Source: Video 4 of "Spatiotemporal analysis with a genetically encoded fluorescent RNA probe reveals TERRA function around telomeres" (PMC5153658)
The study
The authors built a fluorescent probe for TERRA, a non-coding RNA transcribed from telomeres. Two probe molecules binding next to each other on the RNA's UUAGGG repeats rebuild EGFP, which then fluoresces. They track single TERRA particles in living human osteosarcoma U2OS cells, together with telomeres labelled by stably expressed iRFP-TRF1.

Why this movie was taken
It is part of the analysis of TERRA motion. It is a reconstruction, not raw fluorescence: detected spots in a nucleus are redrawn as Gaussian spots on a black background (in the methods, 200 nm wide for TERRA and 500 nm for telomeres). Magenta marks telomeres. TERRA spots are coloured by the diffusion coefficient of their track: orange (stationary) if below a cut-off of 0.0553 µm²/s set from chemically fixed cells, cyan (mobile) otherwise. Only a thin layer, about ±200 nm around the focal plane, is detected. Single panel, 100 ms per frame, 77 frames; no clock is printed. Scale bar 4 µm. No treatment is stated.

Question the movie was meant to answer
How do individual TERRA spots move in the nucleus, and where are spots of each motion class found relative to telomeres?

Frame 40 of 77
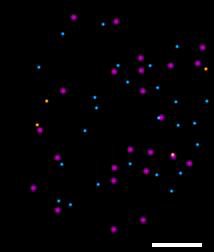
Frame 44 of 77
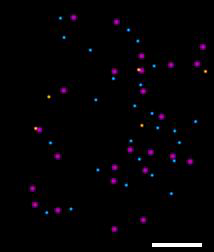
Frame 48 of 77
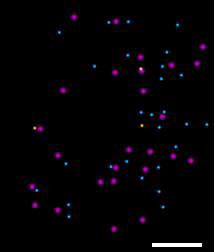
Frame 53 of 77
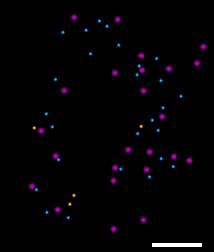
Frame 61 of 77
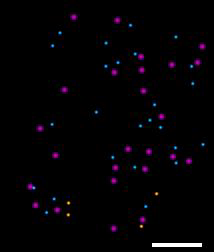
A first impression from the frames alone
A second long-lived TERRA hold, drawn as mobile-class throughout, beside the central site. A mobile-class particle is seen in every sampled frame from 42 to 66 (about 2.4 s). It stays within roughly 0.3-0.4 µm of one position while other particles pass between it and the central site. It lies about 0.7-1.15 µm from the visible telomere, too far for simple TRF binding. After frame 66 it, or a successor, loosens and drifts. Two stable positions 1.5 µm apart for over 2 s suggest a shared structure, such as the edges of a nuclear body, a chromatin domain or a subtelomere, rather than two chance pauses. The earlier notes missed this hold, and the class label hides it. Frame-to-frame identity is inferred from position. The structure is a guess.

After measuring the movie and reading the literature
Telomere RNA spot holds still beside a telomere
In one recorded cell, a telomere-RNA spot drawn as 'mobile' stayed in a patch about a quarter of a micrometre across, roughly 1 µm from a telomere, for about six seconds; the paper already plots this place as one of its bright TERRA foci, and no shared structure with a second still spot nearby was shown.

Untested first: no nuclear-body marker was imaged and the authors' track table is not available, so neither the cause of the hold nor its mobile label can be settled. All of this is one site in one recording.

The first reader saw a TERRA spot, coloured mobile, that stays put near a telomere for 2.4 s. That is right. In 26 of 26 frames from 41 to 66 a cyan spot lies within 0.21 µm of one position, with a radius of gyration of 0.12 µm and a mean square displacement that stops growing. It sits 0.95 µm from the telomere. Molecules diffusing at the paper's mean mobile rate never stayed this tight in 20,000 simulations.

The movie understates the event. Video S3 shows the same cell with about twice as many spots, of which S4 draws a subset, shifted six frames. There the position is also held by an earlier 36-frame track that S4 omits. It is occupied in 64 of 70 frames; simulated free diffusion reached 40 at most. Raw video S1 has a spot there for about 6 s. A four-frame break coincides with a bright neighbour, probably merged by the detector (inference).

So this is a persistent TERRA focus off the telomere, with no telomere-protein signal there. It is brighter than most spots but ordinary beside still ones (3 of 13 orange tracks are brighter), so it need not hold more than one fluorophore.

The mobile label does not fit my measurement: the paper's estimator gives 0.025-0.035 µm²/s, below 0.0553, and 23 of 27 short windows agree. But my coordinates come from compressed video, my linking may differ, and 2 of 14 orange tracks also miss the cut.

The proposed shared structure is not supported. The two sites do not move together, and a pair this close is almost certain by chance. One measurement leans the other way: 15 of 22 foci have a close neighbour, expected in 4.2% of random placements. Foci may cluster mildly; nothing singles out this pair.

The source paper already contains the main fact. Figure 2b plots both sites as foci, Figure 3b shows cyan patches at both, and Supplementary Fig 6c puts the commonest off-telomere peak at 1.00 µm. Later work reports anomalous motion of non-telomeric TERRA foci and slow clusters.

What remains is a caution: S4 omits 52 of 124 longer tracks, without clear speed bias, and its colours can hide a still focus.

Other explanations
Shared structure with the central site (first reader): about 7%. Against: steps uncorrelated (-0.05, -0.17), and at least one pair within 1.5 µm occurs in 99.9% of random placements. For, weakly: 15 of 22 foci have a neighbour within 1.5 µm; random placement gives a median of 10, and 15 or more in 4.2%. So foci may cluster mildly in this nucleus; that does not pick out this pair.
Chance succession of free particles: below 2%.
Unlabelled or dim telomere: below 5% in the focal layer; repeats lacking TRF1 not excluded.
Non-TERRA object or probe aggregate: about 10%. The paper finds 71% of probe spots overlap TERRA FISH; this spot was not tested.
Detector artefact: below 3%.
Cause of the cyan label: a jump or neighbour joined in the authors' track, noisier original coordinates, or a labelling error; cannot tell. My linking and compressed coordinates misplace 2 of 14 orange tracks too.

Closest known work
Nearest: PMC5153658 (source, opened): the same focus is plotted and the distance class described. Left over: the mobile label on a still focus, and tracks missing from S4; both are cautions about a video, not new biology.
PMC8841788 (passages opened): non-telomeric TERRA foci move anomalously at 0-1 s (alpha 0.52, mean D 0.037 µm²/s), hopping between chromatin cages proposed. Same kind of motion; different label.
PMC6152429 (passages opened): MS2-tagged TERRA in AGS cells; particles mean D 0.09, clusters 0.02 µm²/s, near this hold's value.
PMC11168465 (passages opened): TERRA relocates from telomeres to nucleoplasm; not this motion.
PMC7924958 (abstract only): Rad52 confined in repair foci; analogy.

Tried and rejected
Correlated motion of the two sites, or of hold and telomere: none.
The 1.5 µm pair as special: not supported, though foci overall are closer than random, P=0.042.
Start at frame 41: rejected; S3 and S1 show it earlier.
More than one EGFP from brightness: not supported once compared with orange tracks.
S4 preferentially dropping slow tracks: no clear bias.
Longest-run occupancy: weak; nulls reached 14-32 frames against 26-29.
Foci enriched 0.75-2 µm from telomeres here: 68% of 22 against 58% of detections; not tested, small.
Single-step bleaching near S1 frame 63: suggestive only; dips to 22-28 at frames 56 and 60, and the spot could have left the layer.

